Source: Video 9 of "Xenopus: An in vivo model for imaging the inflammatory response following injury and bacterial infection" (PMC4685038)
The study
The authors film fluorescently labelled myeloid cells (granulocytes and macrophages) in living, anaesthetised transgenic Xenopus laevis larvae (stage 46 or older), and test how these cells behave after different sterile wounds and after wounds infected with bacteria.

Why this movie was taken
It is the smallest of four sterile injuries compared (forceps pin prick, laser ablation of one pigment cell, biopsy punch, tail amputation). A single melanophore was irradiated with a continuous argon laser pulse for 1 min. The larva carries lurp1:GFP, which labels most myeloid cells (green), both granulocyte-like and macrophage-like, so colour does not separate the two types. The red fluorescence at the top comes from debris of the ablated melanophore and marks the injury site. Single field, dual-channel confocal time lapse, one frame every 30 s; the printed clock runs from 30 to 74 min after the laser blast. Scale bar 50 µm.

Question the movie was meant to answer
What do the labelled myeloid cells around a single destroyed pigment cell do over this period, in shape, movement and position relative to the injury?

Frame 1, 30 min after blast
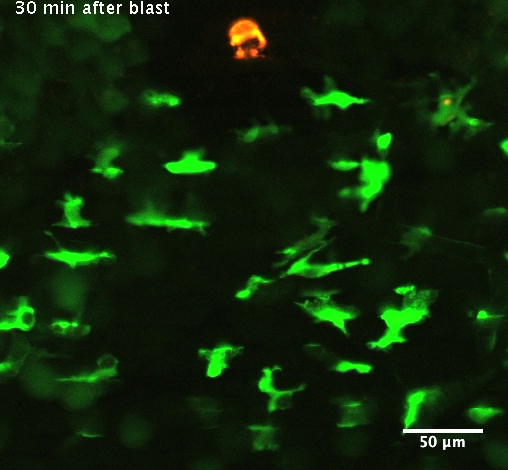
The lurp1:GFP-labelled myeloid cells here, granulocytes and macrophages together, patrol the larva's tissues, crawling by actin-driven protrusions and engulfing debris. In other wound models, dying cells release ATP and other damage signals, while neighbouring tissue produces hydrogen peroxide and chemokines; myeloid cells read these cues, polarise and migrate toward the source. The laser has killed one melanophore, so the experiment probes whether such a small sterile source can recruit cells, and from how far.

At 30 min, the melanophore is a compact, fluorescent remnant about 25 µm across, with no labelled cell touching it. The nearest myeloid cells lie a few tens of micrometres away, and dozens more are scattered beyond them. Most are spread or elongated, with blunt lobes or thin processes, suggesting motile or probing cells rather than rounded, circulating ones. Many share a long axis running across the line to the wound, so tissue architecture probably guides their shape as much as any chemical gradient. A few contain dark, rounded spaces, possibly vacuoles, and a dim branched cell overlaps a speck of debris-like signal that it may have ingested. Recruitment may already have begun before filming; one frame cannot show direction, and shape alone cannot securely separate granulocytes from macrophages.

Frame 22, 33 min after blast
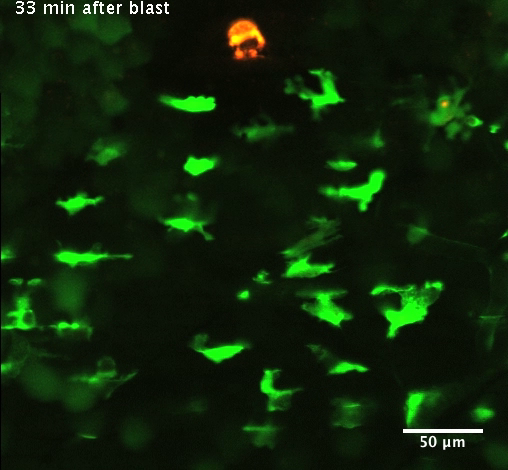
The two myeloid cells nearest the dead melanophore both close in on it within about three and a half minutes, crawling and remodelling mainly along the shared tissue axis. The cell on one flank advances its blunt front about 23 µm, roughly 6-7 µm/min, and the front becomes lobed, as expected of actin-driven protrusion. Its gap to the remnant falls from about 43 to 27 µm, although the cell also brightens and enlarges, so part of this change is probably the cell rising into focus. The cell on the other flank retracts a process on its far side while extending branches on its wound-facing side, and its gap narrows from about 31 to 20 µm, a possible sign of polarisation toward the remnant.

Farther away, one cell withdraws a long process of about 20 µm within roughly a minute, probably by actomyosin contraction; others shorten or swing into the common axis. These mixed directions fit guided patrolling as well as weak chemotaxis. The remnant remains untouched. The debris-like speck stays within the dim branched cell as that cell reshapes, modestly supporting ingestion.

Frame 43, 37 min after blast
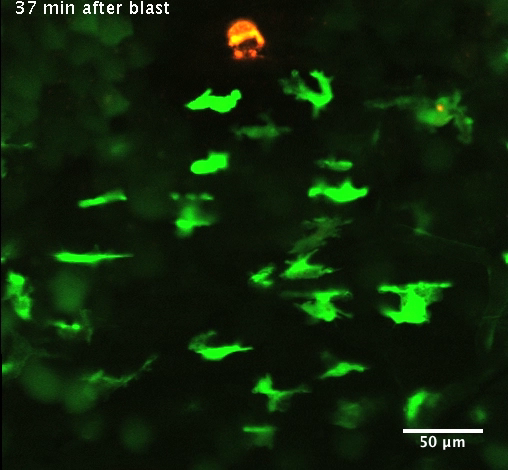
A subset of myeloid cells now shows a bias toward the dead melanophore, while others remodel in place. The cell on one flank retracts its thin tail and crawls about 16 µm, roughly 4 µm/min. It also raises lobes toward the remnant, leaving a gap of about 20 µm. A cell farther out on that side streamlines into a rod and advances about 14 µm. On the opposite side, a cell absorbs its side lobe and shifts about 9 µm the other way, so both sides move inward along the tissue axis. Opposing movements around a fixed remnant argue against tissue drift and fit a weak attractant steering cells along structural tracks, although chance patrolling could produce the same pattern in so few cells.

The cell on the other flank reshapes without closing its gap, and many distant cells stay put. The dim branched cell sends a long process wound-ward; its speck shifts with the cell body, strengthening the case for ingestion. Nothing contacts the remnant yet.

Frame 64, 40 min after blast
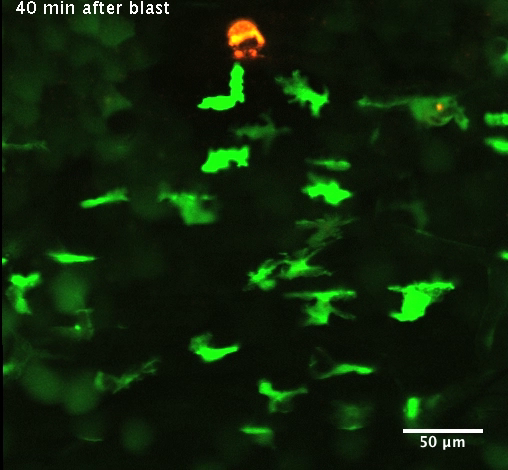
The nearest bright myeloid cell now breaks from the tissue axis and steers at the dead melanophore. Its wound-facing lobe grows steadily into a blunt arm about 8 µm wide, advancing roughly 16 µm at about 5 µm/min, while the tail end draws in by about 7 µm. The arm turns almost 90° from the cell body and stops within a few micrometres of the remnant, without visible contact. Such a turn is stronger evidence for a local attractant than the earlier movement along shared tracks. Actin assembly at the tip probably drives it, with myosin contraction pulling in the rear; the arm's beaded outline may reflect constriction as it squeezes through tissue.

The cell behind it extends a lobed front about 12 µm, mostly along the axis. The other flank cell withdraws one wound-facing branch yet keeps another, so it is still probing. From about 38 min two bright cells crawl into the field beyond the speck-bearing cell, the first sign that cells from farther off are moving this way. A distant rod-shaped cell instead retracts its wound-ward end by about 20 µm, showing that the response remains selective.

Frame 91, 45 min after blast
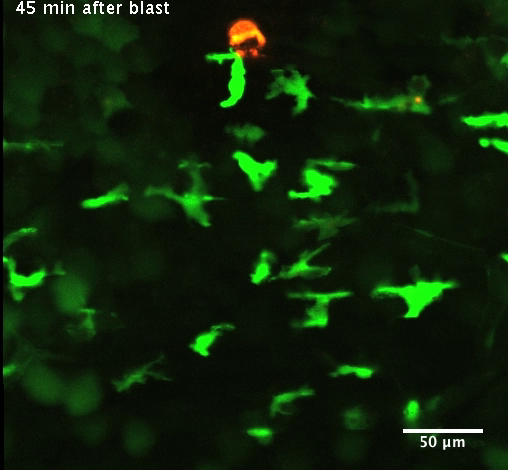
The first myeloid cell now reaches the dead melanophore and appears to start exploring its surface. Its arm thins as it bridges the last few micrometres, touching the remnant by about 42 min, though overlap in depth cannot be excluded. A small lobe forms at the contact; by the end of the interval a process of about 18 µm runs sideways from it along the tissue axis, and the rear has drawn in by about 13 µm. This suggests a switch from directed approach to probing, possibly through receptors for dying-cell signals; the remnant's outline gives no sign of engulfment.

Just before 45 min every cell in the field changes shape in one step by as much as in about 2 min of ordinary filming. Recording probably paused without the clock showing it, so the growth of the sideways process was not seen and speeds across that step are overestimates.

The other flank cell shifts about 7 µm inward with its ruffled branches, bringing one to about 10 µm from the remnant, and the speck-bearing cell streamlines, carrying its speck about 13 µm wound-ward. A dim cell farther out raises a process toward the wound. However, the bright cell behind the first slides about 18 µm along the axis without coming closer, and the distant rod that was retreating shrinks and fades from view, probably leaving the focal plane.

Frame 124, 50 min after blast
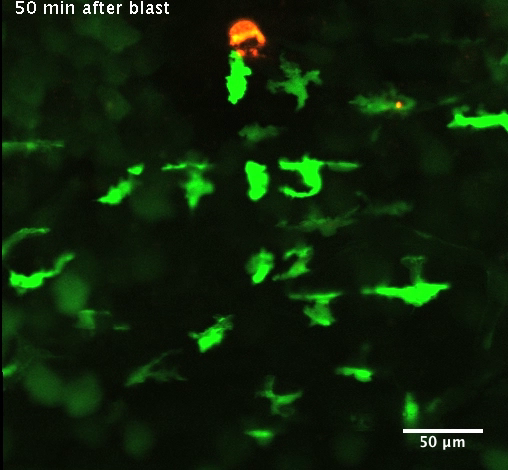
The first myeloid cell stays docked at the dead melanophore but withdraws its sideways process, about 18 µm over roughly 3 min. It draws in its tail and thickens into a ruffled body joined to the remnant by a narrow neck. The probing was therefore transient, and the remnant's outline still shows no engulfment. Actomyosin contraction probably pulls cytoplasm forward while the front remains adherent.

The sideways process needs a cautious reading: several cells far from the wound also end in flat bars along the same axis, so it may have been spreading along a tissue boundary rather than exploring debris.

Other cells show a partial wound-ward bias. The speck-bearing cell shortens by about 20 µm as its speck moves some 12 µm wound-ward; a large distant cell raises a bar-tipped process of about 15 µm and withdraws its opposite point. The other flank cell re-branches about 12 µm short of the remnant without making contact. The bright cell that had followed the first compacts and slips about 8 µm away from the wound, so proximity alone does not draw cells in.

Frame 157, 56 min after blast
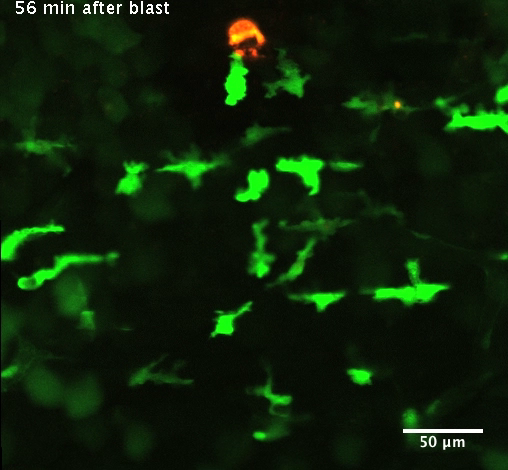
The myeloid cells now show how they cross the tissue: several send a process wound-ward, spread its tip into a bar along a shared line, then draw the body up into it. Two T-shaped cells collapse this way, one body rising about 10 µm into its bar, and a C-shaped cell withdraws its trailing limb by about 18 µm, mostly after 53 min. The bars therefore look like adherent leading edges, probably gripping tissue boundaries or fibres while actomyosin pulls the rear forward.

Deeper in the field, one cell raises a process about 18 µm wound-ward, and another replaces a ruffled front with a single process as its body advances roughly 10 µm. A far flank cell extends about 25 µm along the axis, and on the opposite side a third bright cell enters the field at about 54 min.

Recruitment stays partial. The first arrival remains docked at the remnant. Its flank neighbour extends a faint process to the remnant's level and pulls in its trailing limb, but still stops about 10 µm short. A compact cell pushes a foot away from the wound. Two cells appear to touch at 53 min, then separate, perhaps by contact repulsion.

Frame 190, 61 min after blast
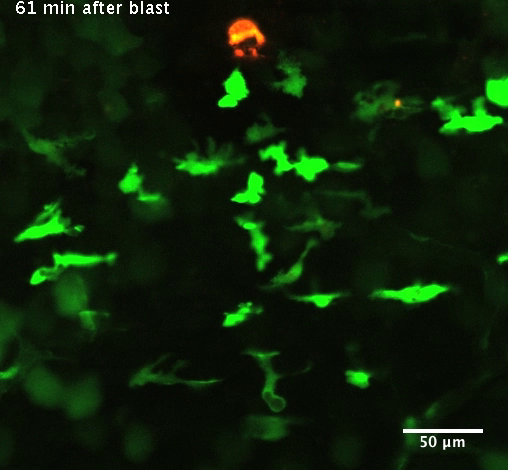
The first myeloid cell now lets go of the dead melanophore. Its neck thins and withdraws between about 59 and 61 min, opening a gap of roughly 8 µm, while a small foot appears at its rear. The remnant keeps its outline and no debris signal leaves with the cell, although the speck carried by another cell shows that such cargo would be visible. The visit therefore looks like brief inspection without detectable uptake. The flank neighbour ruffles about 11 µm from the remnant but still makes no contact.

Farther out, wound-ward crawling persists: the former C-shaped cell extends its front about 10 µm as its trailing leg is absorbed, and a waist narrows between front and rear. A deep cell spreads a new front bar while its rear rounds into a hollow bulb, possibly a vacuole. Yet the compact cell's foot, pushed away from the wound, also flattens into a bar, so bars mark adhesion to tissue structure in either direction. Another cell absorbs its wound-ward stub of about 16 µm.

The speck-bearing cell swells into looping ruffles around a nearly stationary speck, perhaps sampling fluid by macropinocytosis. Attraction therefore appears weak and reversible.

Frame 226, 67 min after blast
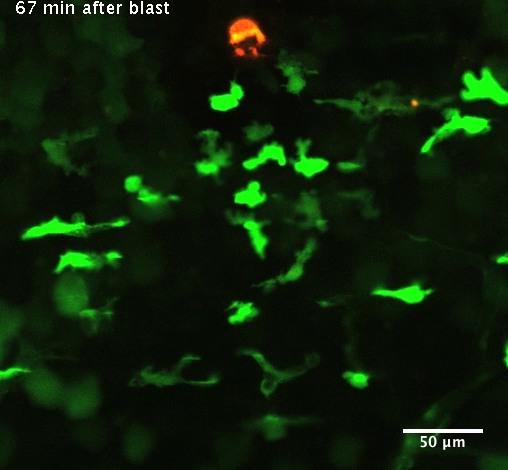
The first visitor to the dead melanophore now reverses polarity and retreats. Most of its cytoplasm moves out of the wound-facing lobe into the former rear foot, which becomes the main body, while the old front shrinks to a stub with a thin strand, perhaps a retraction fibre. The gap roughly doubles to about 16 µm and no debris signal leaves, further supporting inspection without detectable uptake. The flank neighbour, about 11 µm away, is now the closest cell but still makes no contact.

The waisted cell thins to a bridge at about 63 min and by 66 min has parted into two bodies of similar size. This could be two touching cells separating or a division; no mitotic rounding preceded it, and the saturated label would hide a border.

Wound-ward movement continues elsewhere. A far flank cell collapses its ruffles and extends about 28 µm inward at some 5 µm/min, its neighbour absorbs a trailing bulb, and a dim cell raises a broad front about 16 µm. Opposite them, a large bright cell pushes its lobed front about 16 µm inward. The speck-bearing cell sends a 25 µm process wound-ward by mid-interval; its speck later shifts about 11 µm the opposite way, so cargo position does not report migration direction. A bright cell beside it extends obliquely, and one deep bar-shaped cell retracts, rounds and fades, probably leaving the focal plane.

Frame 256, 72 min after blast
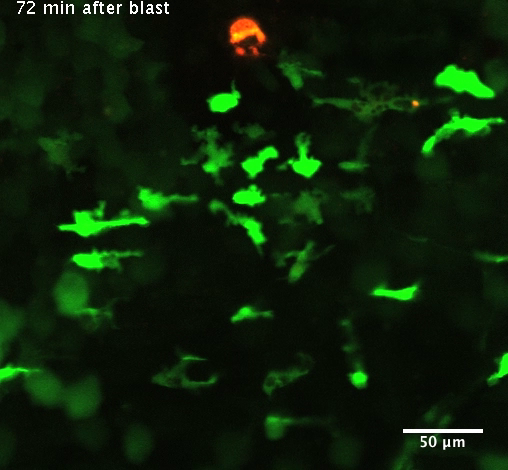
The first visitor to the dead melanophore stops retreating and rounds up. It absorbs most of its old front but keeps a thin strand pointing at the remnant, and the body barely moves. It therefore seems to have lost polarity rather than turned to flee. The remnant keeps its shape; its two small lobes dim together, on the visited and unvisited sides alike, which fits fading or a focus shift rather than removal by a cell. No other cell reaches it.

Inward crawling continues along the tissue axis from both sides. Three far flank cells each push a slim front 11-13 µm at about 2-3 µm/min. One pulls its rear in by about 24 µm and late on raises a ruffled lobe off the axis; another absorbs its trailing bulb by about 71 min, probably by actomyosin contraction. Opposite them, a large bright cell fuses its lobes into one blunt body and advances about 16 µm.

Deeper cells mostly remodel: a Y-shaped one collapses into a compact, vacuolated body, while a small one's beaded wound-ward process becomes clearer. The speck-bearing cell ruffles around a stationary speck. Attraction may persist at a distance without bringing cells into lasting contact, though axis-guided patrolling remains possible.

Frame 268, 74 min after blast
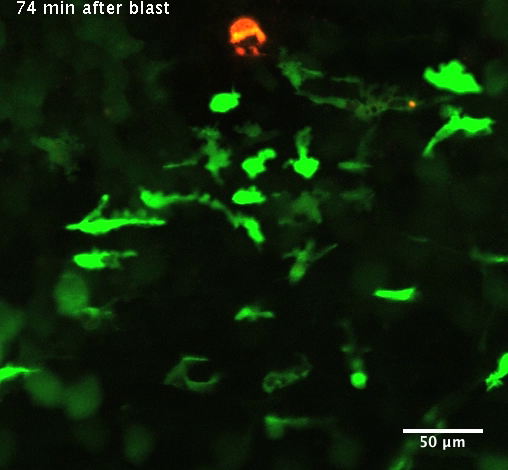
By 74 min the myeloid cells are still crawling toward the dead melanophore, but they have not gathered on it. The first visitor stays rounded about 40 µm from the remnant's centre, leaving a gap of about 22 µm, and its thin wound-facing strand has nearly gone, probably reflecting lost adhesion or polarity. The flank neighbour remains the closest cell, about 11 µm from the remnant and not touching it. The remnant keeps its shape.

On one far flank, a cell streamlines and advances its front about 12 µm, drawing up its rear, while its ruffled lobe narrows into an oblique process. Its neighbour's inward process meets another cell's arm; depth overlap could mimic this contact. On the opposite flank, the large bright cell shifts about 7 µm inward behind a broad front, and the cell beside it retracts its outer tail.

The vacuole-rich, speck-bearing cell sends its process about 9 µm toward the flank neighbour, perhaps touching it. A dim cell instead extends about 12 µm away along the axis. Overall, the movie supports a weak wound-ward bias, guided by tissue structure, that leaves a loose gathering around the remnant but only one transient contact with it.

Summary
Myeloid cells crawl by actin-driven protrusion and rear contraction. In other wound models, ATP, hydrogen peroxide (PMC3629559) and chemokines bias that crawling; none was measured here. At 30 min no labelled cell touched the dead melanophore. By 37 min both nearest cells had closed in, the faster at about 5-7 µm/min, mostly along a shared tissue axis. By 40 min one had turned nearly 90° toward the remnant; it appeared to touch it by about 42 min and stayed docked until about 59-61 min. It then detached, shifted its cytoplasm into its former rear by 67 min, and rounded up by 72-74 min, with no detectable debris uptake. The other flank cell narrowed its gap from about 31 to 11 µm and ended as the closest cell. Deeper and flanking cells crawled inward, often spreading bar-shaped fronts, and bright cells entered from beyond the field. Cells within about 100 µm rose from roughly four to seven or eight, one of these gained when a single bright body parted into two. Their labelled area nearly doubled by 50-58 min, then eased. Some cells remodelled in place, faded or moved away.

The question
The movie answers this partly. Shape and movement are clear: cells switch within minutes between rods, T-shapes, branched and rounded forms, while crawling. Position changes modestly: tracked cell bodies moved toward the remnant in about two-thirds of 5 min steps, averaging 2 µm per step (compare 30 and 74 min). Only one made apparent contact (approach at 40, docked at 50, retreating at 67 min). Background structures shifted about 6 µm away from the remnant, so drift cannot explain the approach. Yet the cells converged as well on the middle of the field as on the remnant, so recruitment is supported but chemotaxis is not proved. There is no pre-wound or unwounded comparison, the first 30 min and the tissue beyond the field are missing, and cells leave focus. About 2 min also seem unrecorded just before 45 min. The label cannot separate granulocytes from macrophages.

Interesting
1. A cell stayed at the remnant for about 17 min (perhaps 19 with the gap), then left without visible uptake, and none replaced it. In zebrafish spinal cord, microglia take up debris of a laser-killed neuron within 20-30 min (PMC4553390). Here the corpse may lack strong "eat-me" signals, be too large, or be shielded by tissue. The visit is fairly secure; true contact is less so. Test with z-stacks, a phosphatidylserine reporter and longer filming.

2. Several cells flattened their fronts into bars along a shared axis, then drew the body up. Tissue fibres or boundaries may provide grip. The pattern is clear; the cause is a guess. Test by imaging collagen and muscle boundaries with an F-actin reporter, then disrupting matrix or myosin.

3. A vacuolated cell, starting about 130 µm from the remnant, carried a debris-like speck throughout. It may have ingested melanophore material before filming, or older pigment. Carriage is likely, since speck and cell often shifted together; its origin is unknown. Test by filming from before ablation with a photoconverted melanophore and a lysosome marker.

